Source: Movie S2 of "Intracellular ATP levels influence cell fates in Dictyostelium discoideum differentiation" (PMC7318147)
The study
The authors ask what makes genetically identical amoebae of this slime mold become either stalk cells or spores. They image intracellular ATP in living cells with fluorescent sensor probes adapted to Dictyostelium codon usage.

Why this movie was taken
It is a test of one probe, DicAT1.03Nl, a FRET-type ATP sensor, expressed in single cells of the wild-type Ax2 background. Left panel: cells given DMSO (solvent control). Right panel: cells given oligomycin (2.5 µM), an inhibitor of mitochondrial ATP synthase. Either was added at time 0. Colours show the YFP/CFP ratio, used as a readout of ATP (YFP: ATP-bound form; CFP: ATP-free form). No colour key is printed in the frames shown; in the paper's other movies red is high, and blue and green are low. Confocal (LSM780), 63× oil objective, one image every 10 s for 25 min; the clock is minutes:seconds, from -05:00 to 20:00. Scale bar 50 µm.

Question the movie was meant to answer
Does the probe's ratio signal change after either addition, and if so how, when and in which cells?

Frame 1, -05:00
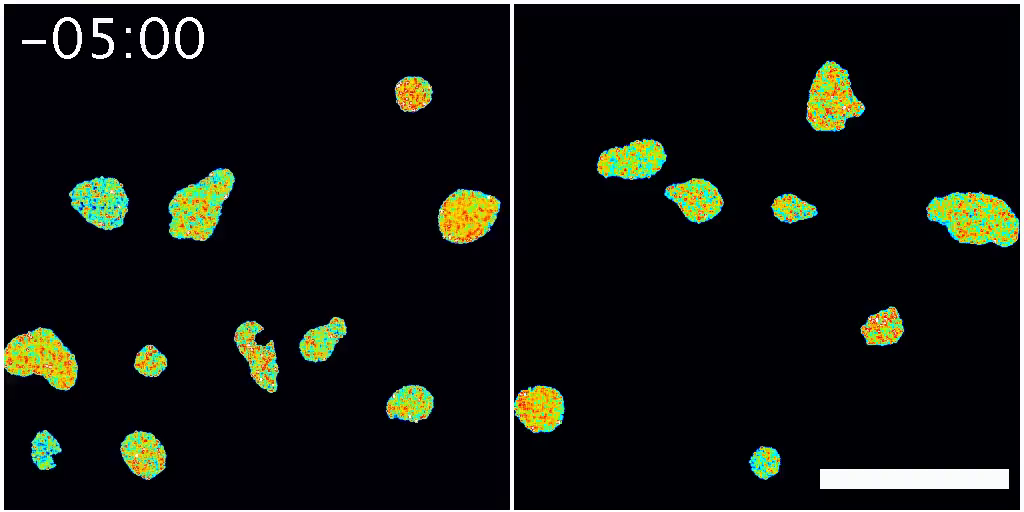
These are single Dictyostelium amoebae, which normally make most of their ATP in mitochondria: respiration pumps protons across the inner membrane, and ATP synthase uses their return flow to make ATP. Actin-driven crawling, ion pumping and biosynthesis spend it continuously, so the ATP level reflects a balance of supply and demand. DicAT1.03Nl reports that level. In probes of this family, ATP binding folds a bacterial ATP synthase ε subunit, bringing CFP and YFP together and raising the YFP/CFP ratio. Oligomycin will block the synthase's proton path, testing whether the probe detects lost mitochondrial supply or whether glycolysis can cover it; DMSO controls for solvent and handling.

Five minutes before addition, both groups hold an intermediate-to-high ratio, so they start from a broadly similar, apparently well-energised state. Individuals differ: in the DMSO group, two cells on the left side read clearly lower than their neighbours, as does a small round cell among those awaiting oligomycin. This may reflect real ATP differences or, in dim or thin cells, a less reliable ratio. The speckle within cells is probably pixel noise, since ATP diffuses too quickly to sustain such fine patches. Many cells are elongated or lobed, as motile amoebae are, though movement cannot be judged from one frame.

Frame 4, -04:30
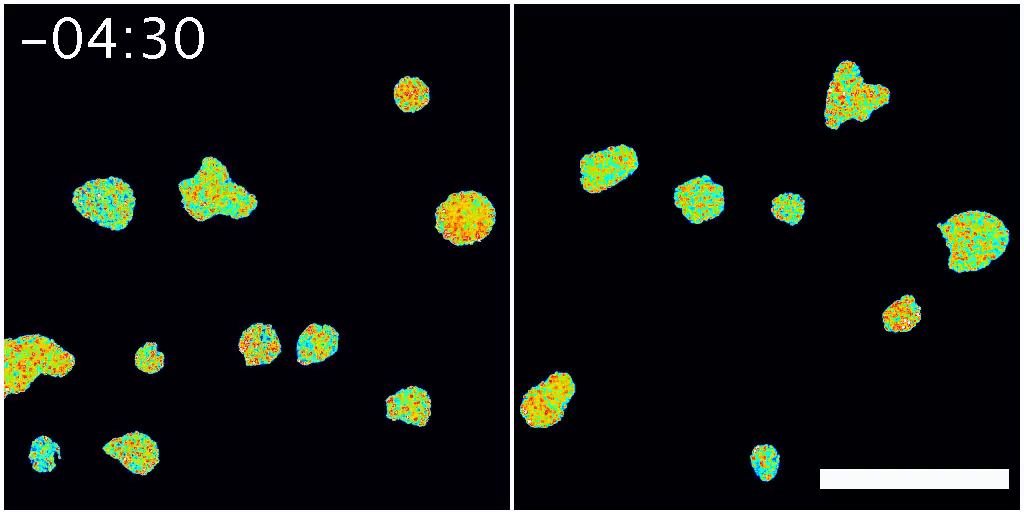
Both groups are crawling, so the amoebae are spending ATP on actin turnover and myosin contraction while supply roughly keeps pace. In the uppermost cell awaiting oligomycin, a small side bulge grows over 30 s into a broad pseudopod, probably pushed out by Arp2/3-driven actin assembly, as known in this species. A DMSO-group cell changes from a deeply notched to a compact shape within about 20 s, perhaps by drawing its lobes together or closing a macropinocytic cup; this probe cannot tell which.

The YFP/CFP ratio shows no group-wide shift despite this remodelling. The large cell nearest the right edge of the oligomycin group reads slightly lower, but a changed focal section could explain that. The two low-reading DMSO cells stay low, so their difference is not momentary noise, though a consistent dim-cell bias remains possible. Nothing has been added yet: this is the baseline variation that any drug response must exceed.

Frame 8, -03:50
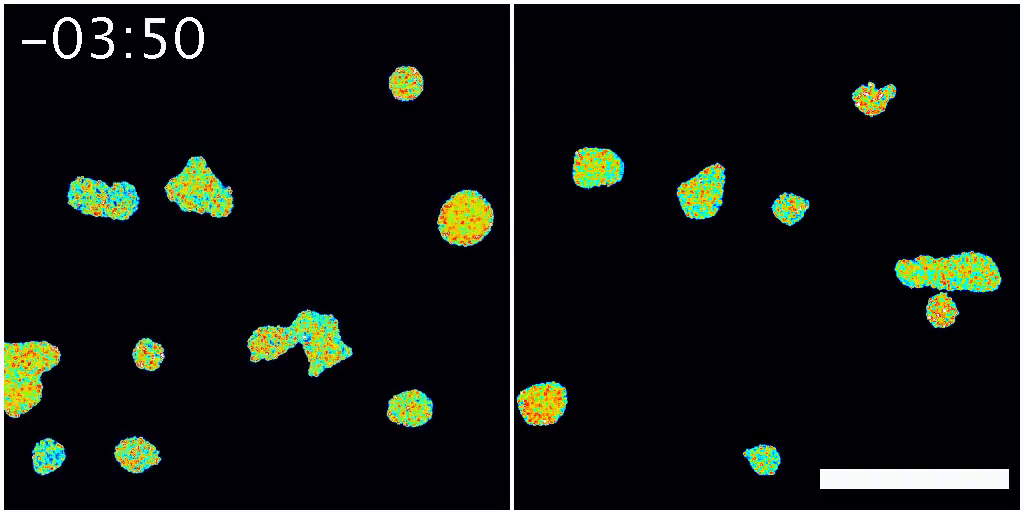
The amoebae keep crawling without measurably depleting their ATP, so supply still matches the cost of movement. The large cell nearest the right edge of the oligomycin group first puts out two projections. It loses the thin one by -04:10 and widens the other into a leading lobe, stretching to nearly 30 µm. Probably actin assembly is concentrating in one pseudopod while myosin II contracts elsewhere. The YFP/CFP ratio stays similar along its length, as expected if ATP diffuses faster than local use can drain it.

The uppermost cell withdraws its arms and shows a much smaller profile, perhaps partly by leaving the confocal section. Its ratio does not fall, so a smaller profile alone need not read low. In the DMSO group, two neighbours come into apparent contact by -04:00 but remain distinguishable; nothing shows that they fuse. The low-reading DMSO cells remain low, and neither group shifts overall before addition.

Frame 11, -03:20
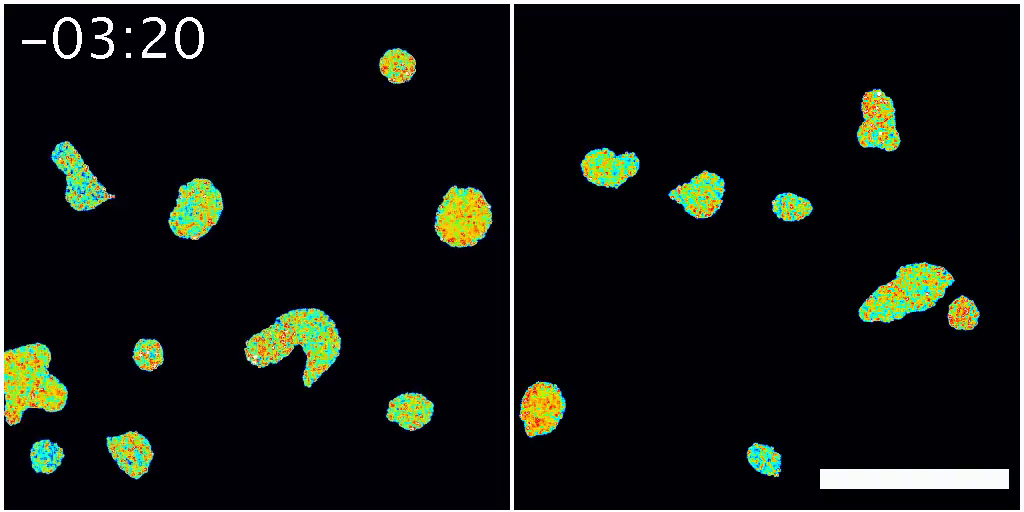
The amoebae keep repolarising and touching without pooling their ATP. Beside the right edge of the oligomycin group, the large cell meets its small round neighbour through a narrow bridge at -03:40 and a wider contact at -03:30, then parts from it by -03:20. The small cell keeps its higher YFP/CFP ratio throughout, which argues for intact membranes and a brief contact, since open cytoplasm would probably let ATP mix. Meanwhile the large cell advances its leading lobe and draws in its opposite end, each by about 10 µm, probably through actin assembly in front and myosin II contraction behind.

The uppermost cell's profile roughly doubles, too fast for growth, so it probably spread back into the confocal section; its ratio holds. The touching DMSO pair separates at -03:40 and meets again, so they had not fused. The upper low-reading DMSO cell stretches while staying low: if that reading is real, its ATP still suffices for remodelling. Neither group's baseline shifts.

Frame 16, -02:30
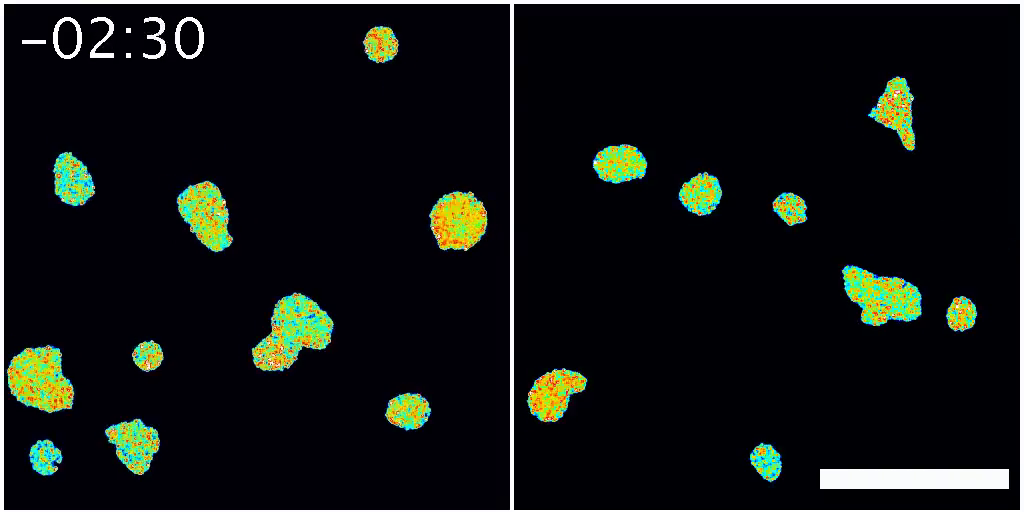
The amoebae repolarise within tens of seconds while their ATP readout stays broadly steady, so ATP supply still meets the cost of changing direction. Having parted from its small neighbour, the large cell sends lobes out across its old long axis by -03:00. By -02:50 it is stretched about 25 µm along the new axis, then draws in its narrow end and broadens. Probably new actin-driven fronts outcompete the old one as myosin II contracts the former ends. The turn may follow from the contact, but spontaneous reorientation is also common in this species.

The uppermost cell also switches, retracting one thin projection as another grows from a different side. Its YFP/CFP ratio holds, as does that of the upper low-reading DMSO cell as it shortens into an oval. The small neighbour reads somewhat lower than at -03:20, within what noise could produce in so small a cell. The touching DMSO pair broadens its contact, yet its two bodies remain distinguishable.

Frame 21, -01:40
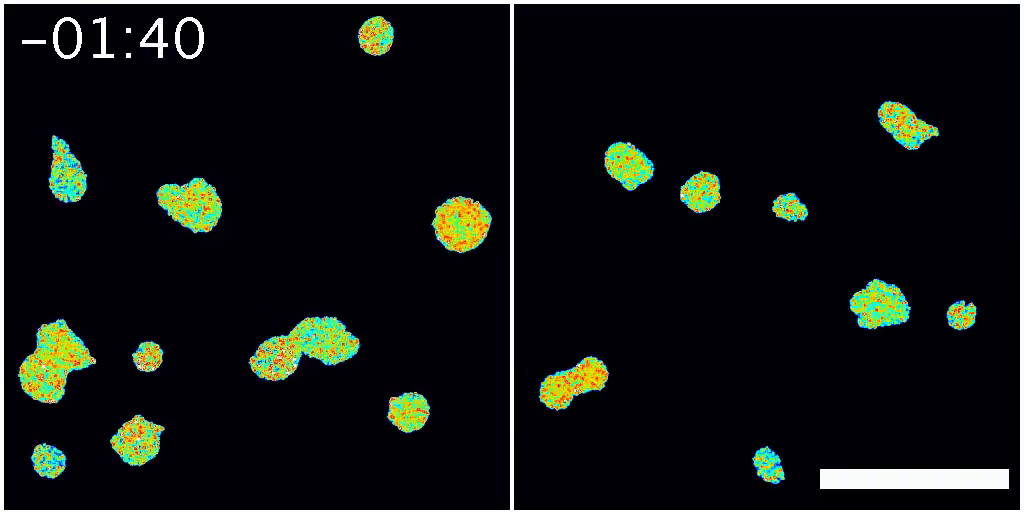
The amoebae go on reshaping, and the DMSO group's YFP/CFP ratio stays level, so crawling alone does not measurably drain ATP. The cells awaiting oligomycin are beginning to read lower: all eight slip a little, most clearly the small neighbour, whose earlier dip continues, then the large cell and a small cell between it and the upper-left pair. Nothing has been added, so a slow change of focus or background in that one field is likelier than failing supply, though a real decline is possible.

The high-reading cell at lower left slips least. It swells its thin arm into a lobe nearly as large as its shrinking body, making a dumbbell by -01:50. Cytoplasm is probably flowing into the new front as myosin II squeezes the rear; early division could also give a waist, but nothing here shows two daughters. Both lobes read alike, as expected of one shared ATP pool.

The large cell stretches at -02:00 along yet another axis, then rounds up. The DMSO pair draws out to a narrow neck, with the lower cell still reading somewhat higher, again arguing against fusion. The upper low-reading DMSO cell grows a tapering projection while staying low, supporting a stable cell-to-cell difference.

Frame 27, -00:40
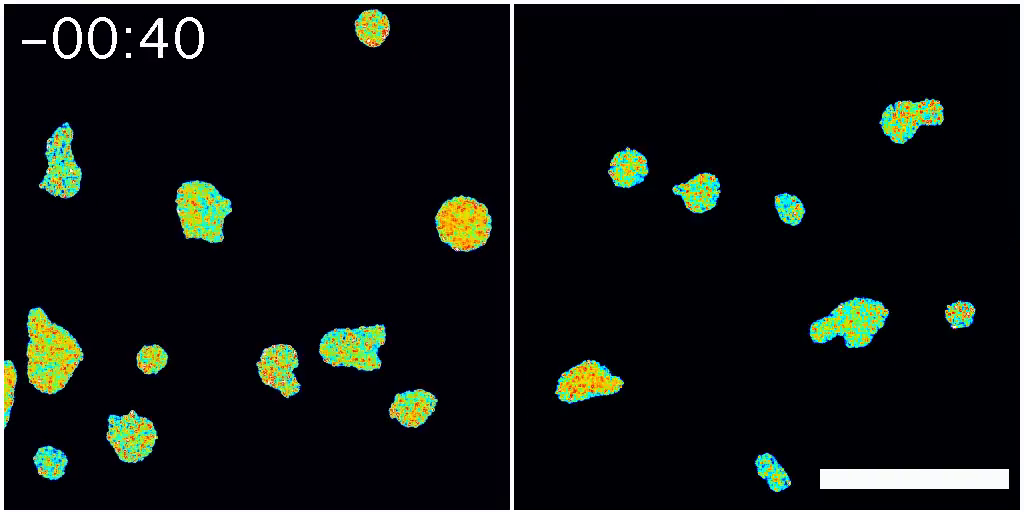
The amoebae keep replacing one front with another, but the field awaiting oligomycin does not hold a steady baseline. By -00:40 its YFP/CFP ratio has slipped in all eight cells, and the group reads roughly 0.1 of the displayed range below its -05:00 level, whereas the DMSO group has lost only about a third of that. No drug is present, so this cannot be synthase block. A shared focus or background drift is the likeliest cause, because cells of different shapes and activity slip together; ATP loss from handling cannot be excluded. Any drug effect must exceed this drift.

The dumbbell cell slips least. It passes through a three-lobed shape, then gathers into one tapered body by -00:40, which weakens the division idea.

The large cell's tip advances roughly 8 µm between -01:20 and -01:10. Such speed could come from a pressure-driven bleb, or from an existing projection entering the confocal section, rather than actin polymerisation alone. By -01:00 the cell has broadened and lost most of the arm; a blunter lobe then forms on the same side. The uppermost cell drops a small projection and extends a lasting one on the opposite side, perhaps as fronts compete. The DMSO pair separates by -01:20, confirming no fusion.

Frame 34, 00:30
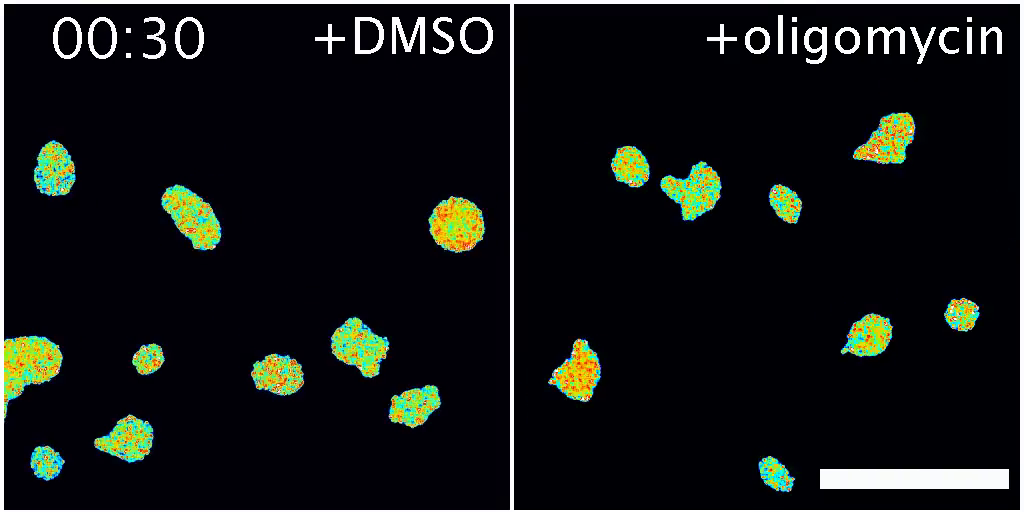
Around addition, the amoebae show no sign of ATP depletion. In the oligomycin group the YFP/CFP ratio instead steps up in all eight cells between -00:20 and -00:10, one frame before the labelled addition, by about 0.1 of the displayed range. The step only restores the level of five minutes earlier, and it largely holds to 00:30. The DMSO group shows no such step. Oligomycin is therefore an unlikely cause, and so is an ATP burst shared by eight cells within 10 s. The cell profiles enlarge together by about a tenth at the same frame, so refocusing or handling while the drug was introduced is likelier, and the earlier slip was probably optical in large part.

Crawling continues. The large cell's profile shrinks sharply and it draws out a thin tail by 00:20, mostly withdrawn by 00:30; probably myosin II retracts an adhered rear, with part of the body leaving the section. Another oligomycin-treated cell extends several lobes, so ATP evidently still supports motility. The topmost DMSO cell, which had been moving toward the field's edge, disappears where the label now sits, so this is no evidence of lysis.

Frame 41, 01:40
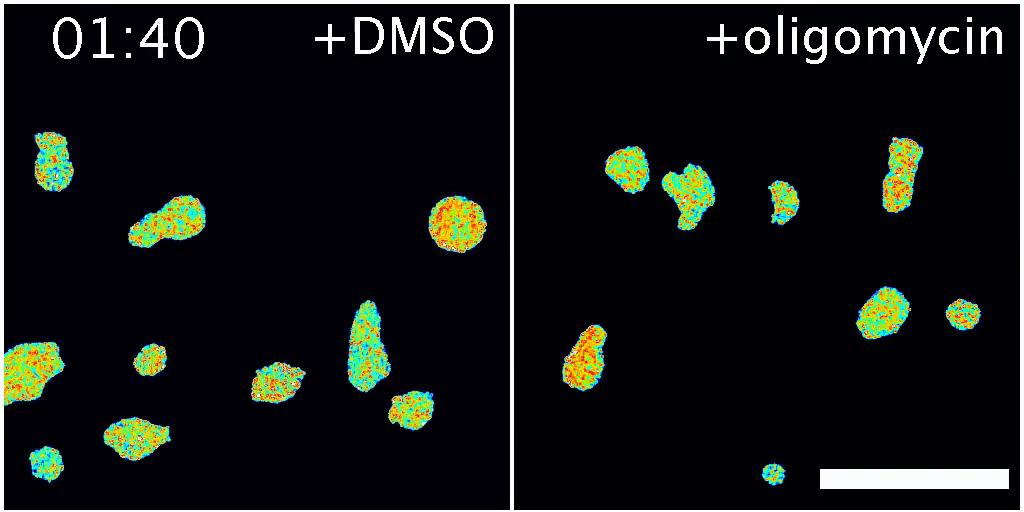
By 100 s after addition, the oligomycin-treated amoebae still have enough ATP to remodel, and no group-wide fall in YFP/CFP ratio separates them from the DMSO cells. The slight rise noted earlier neither builds nor clearly reverses. In other cells the ATP pool can turn over within minutes, so the drug may not yet have blocked much synthase, glycolysis may be covering the loss, or the probe may be too near saturation to show a modest fall.

The uppermost cell rounds up, then by 01:20 stretches to roughly 20 µm along a new axis while keeping its high ratio. The large cell shoots a beaded projection of about 8 µm toward its small neighbour at 00:40 and loses it within 10 s, perhaps blebs or a thin process leaving the section. Its profile shrinks, then spreads by 01:30; a slightly lower reading at 01:00 recovers, so that was not sustained ATP loss. DMSO cells repolarise similarly.

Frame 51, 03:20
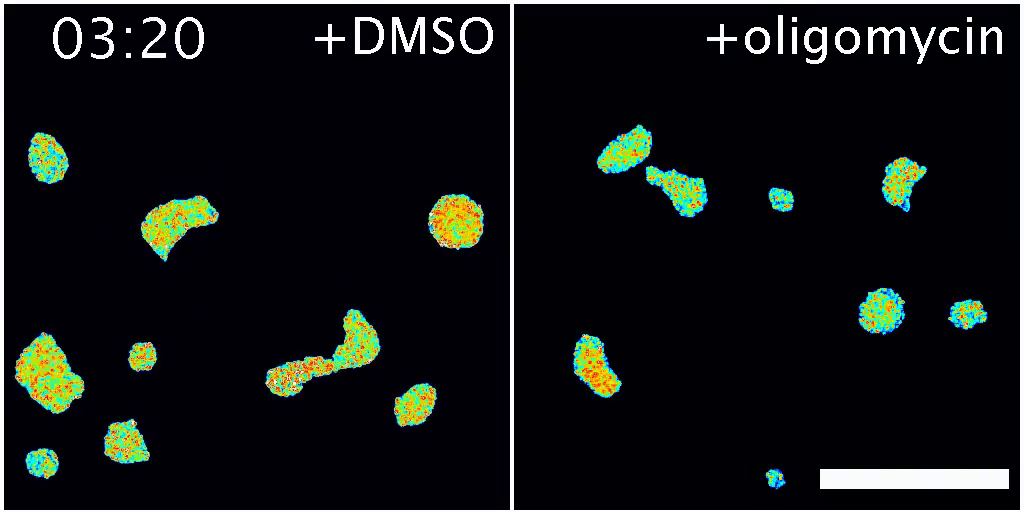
The oligomycin-treated amoebae now read as losing ATP, as expected if blocked synthase no longer replaces what the cells spend. The YFP/CFP ratio falls in all eight from about 02:00, and in seven it ends below the lowest level that cell showed before addition. The smallest cells drop first, though they are the least reliable; the upper-left neighbours, the large cell and its small neighbour follow by about 03:00. The uppermost cell loses as much as the large cell but from a higher start, so it only returns to its pre-addition low. The lower-left cell slips last and least. DMSO cells hold or rise slightly, which argues against a solvent effect. Focus drift may still contribute, but this group-wide fall already exceeds the one before addition.

Motility changes unevenly. The large cell hardly travels after about 01:30, before its ratio has clearly fallen, so low ATP may not be what first stops it. Another treated cell goes from round to spiked by 02:00 and elongated by 02:30, so remaining ATP still drives actin remodelling. In the DMSO group, one cell grows a thin arm from 02:30 and reaches its neighbour by 03:20.

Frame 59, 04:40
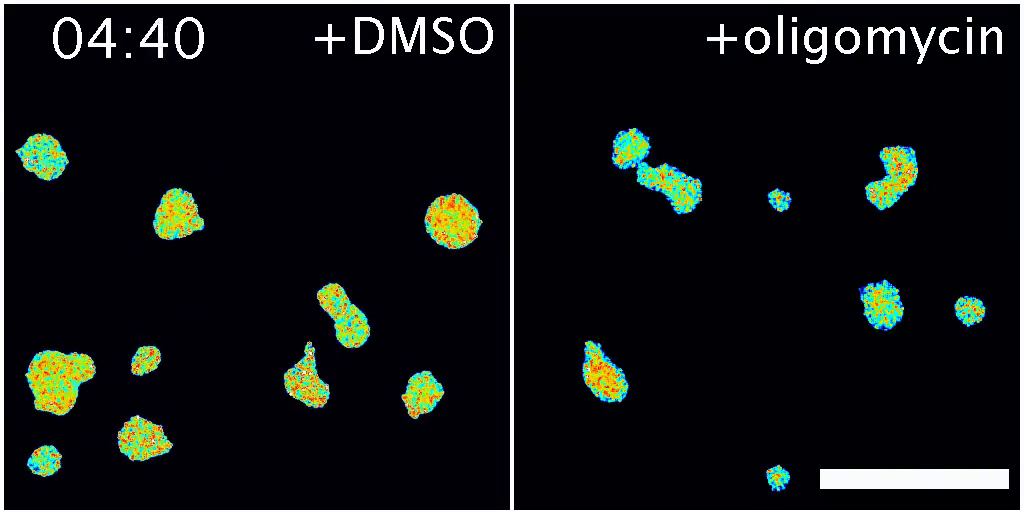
Between 03:20 and 04:40 the treated group's fall pauses, so these amoebae may be approaching a new balance between reduced ATP supply and demand, but cells differ. The upper of the two neighbours at the upper left falls further by about 03:40, joining its lower neighbour, which had already fallen, and the large cell, which slips slowly. The bent cell beneath the label, the uppermost of the group, holds at an intermediate ratio, and the lower-left cell reads highest although it too has lost about 0.1 of the displayed range since addition. Uneven drug entry, glycolytic backup or respiratory dependence could explain the spread. The smallest cells fluctuate too much to judge.

ATP still supports remodelling: the bent cell lengthens and curves after 04:10, while the upper of the two neighbours changes shape, then rounds by 04:30. That rounding alone does not show energy failure, since the crescent-shaped DMSO cell also compacts. The DMSO pair's bridge thins, then parts by 04:00. Its lower cell retracts and regrows projections without a sustained ratio drop, so remodelling alone need not lower the signal.

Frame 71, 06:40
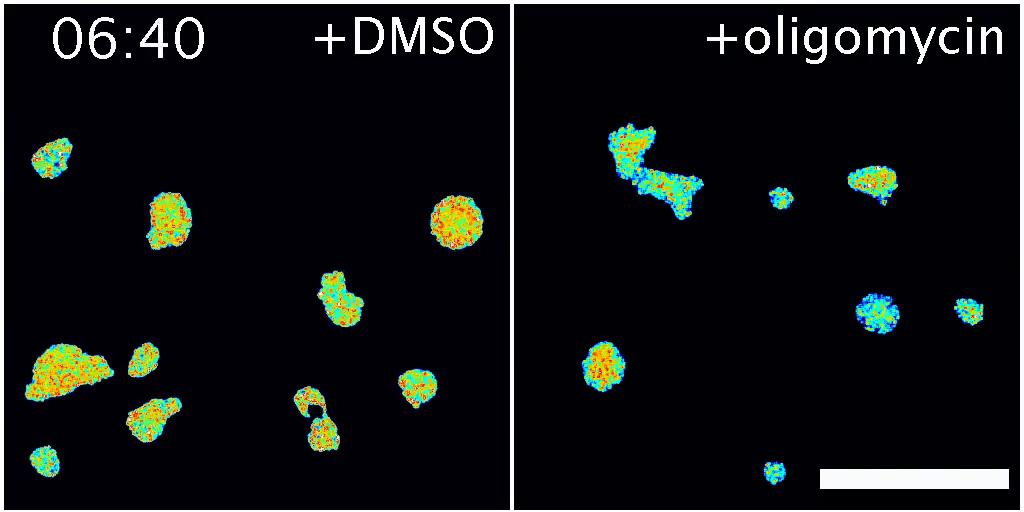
ATP loss after oligomycin is now diverging between cells: the large treated cell keeps draining, while others hold or briefly regain their balance. Its YFP/CFP ratio drops further by 06:00 and is lowest at 06:40, clearly below anything it showed before addition. The lower-left treated cell rises back almost to its starting ratio at about 05:20-06:00 as it broadens and puts out blunt lobes, then falls again by 06:40 as it rounds into an oval. A burst of glycolysis could lift it for a minute, but so could a thicker or better-focused body, so this is not secure evidence of recovered ATP. The upper of the two neighbouring treated cells had already regained part of its loss by 05:00; the lower one stays low yet spreads new projections, so remaining ATP still supports motility.

DMSO cells hold their ratio while remodelling. One narrows into two lobes by 06:20, then by 06:40 curves around a probe-free gap, perhaps a macropinocytic cup, which Ax2 cells can make large, or simply two bent arms enclosing medium.

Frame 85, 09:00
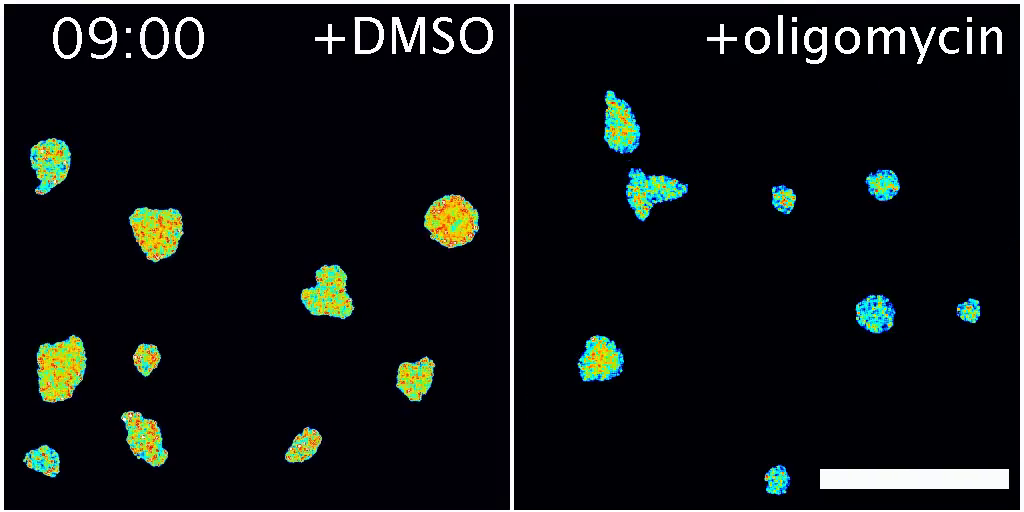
The ATP decline after oligomycin now reaches the two treated cells that had resisted it, as expected if their glycolysis or ATP reserve only delayed the effect of synthase block. The cell beneath the label, the uppermost of the group, carries a thin tail until 07:30, then draws it in; by 08:10 it is small and round, with a YFP/CFP ratio well below its 06:40 level, and it goes on falling. The lower-left cell drops quickly by about 07:20, then holds with fluctuations to 09:00 while still pushing out a lobe at 07:30, so its loss is stepwise rather than steady. The large cell stays low, round and nearly stationary; shortage of ATP for protrusion could keep it so, although it had stopped travelling before its ratio fell. The two upper-left neighbours part by 07:30 and keep remodelling at a moderate or low ratio, so the remaining ATP still drives their actin.

Among DMSO cells, a large round one keeps a high ratio, so rounding alone does not lower the signal. The curved cell's gap opens by 07:00 with no visible vacuole left inside, which makes bent arms likelier than a macropinocytic cup.

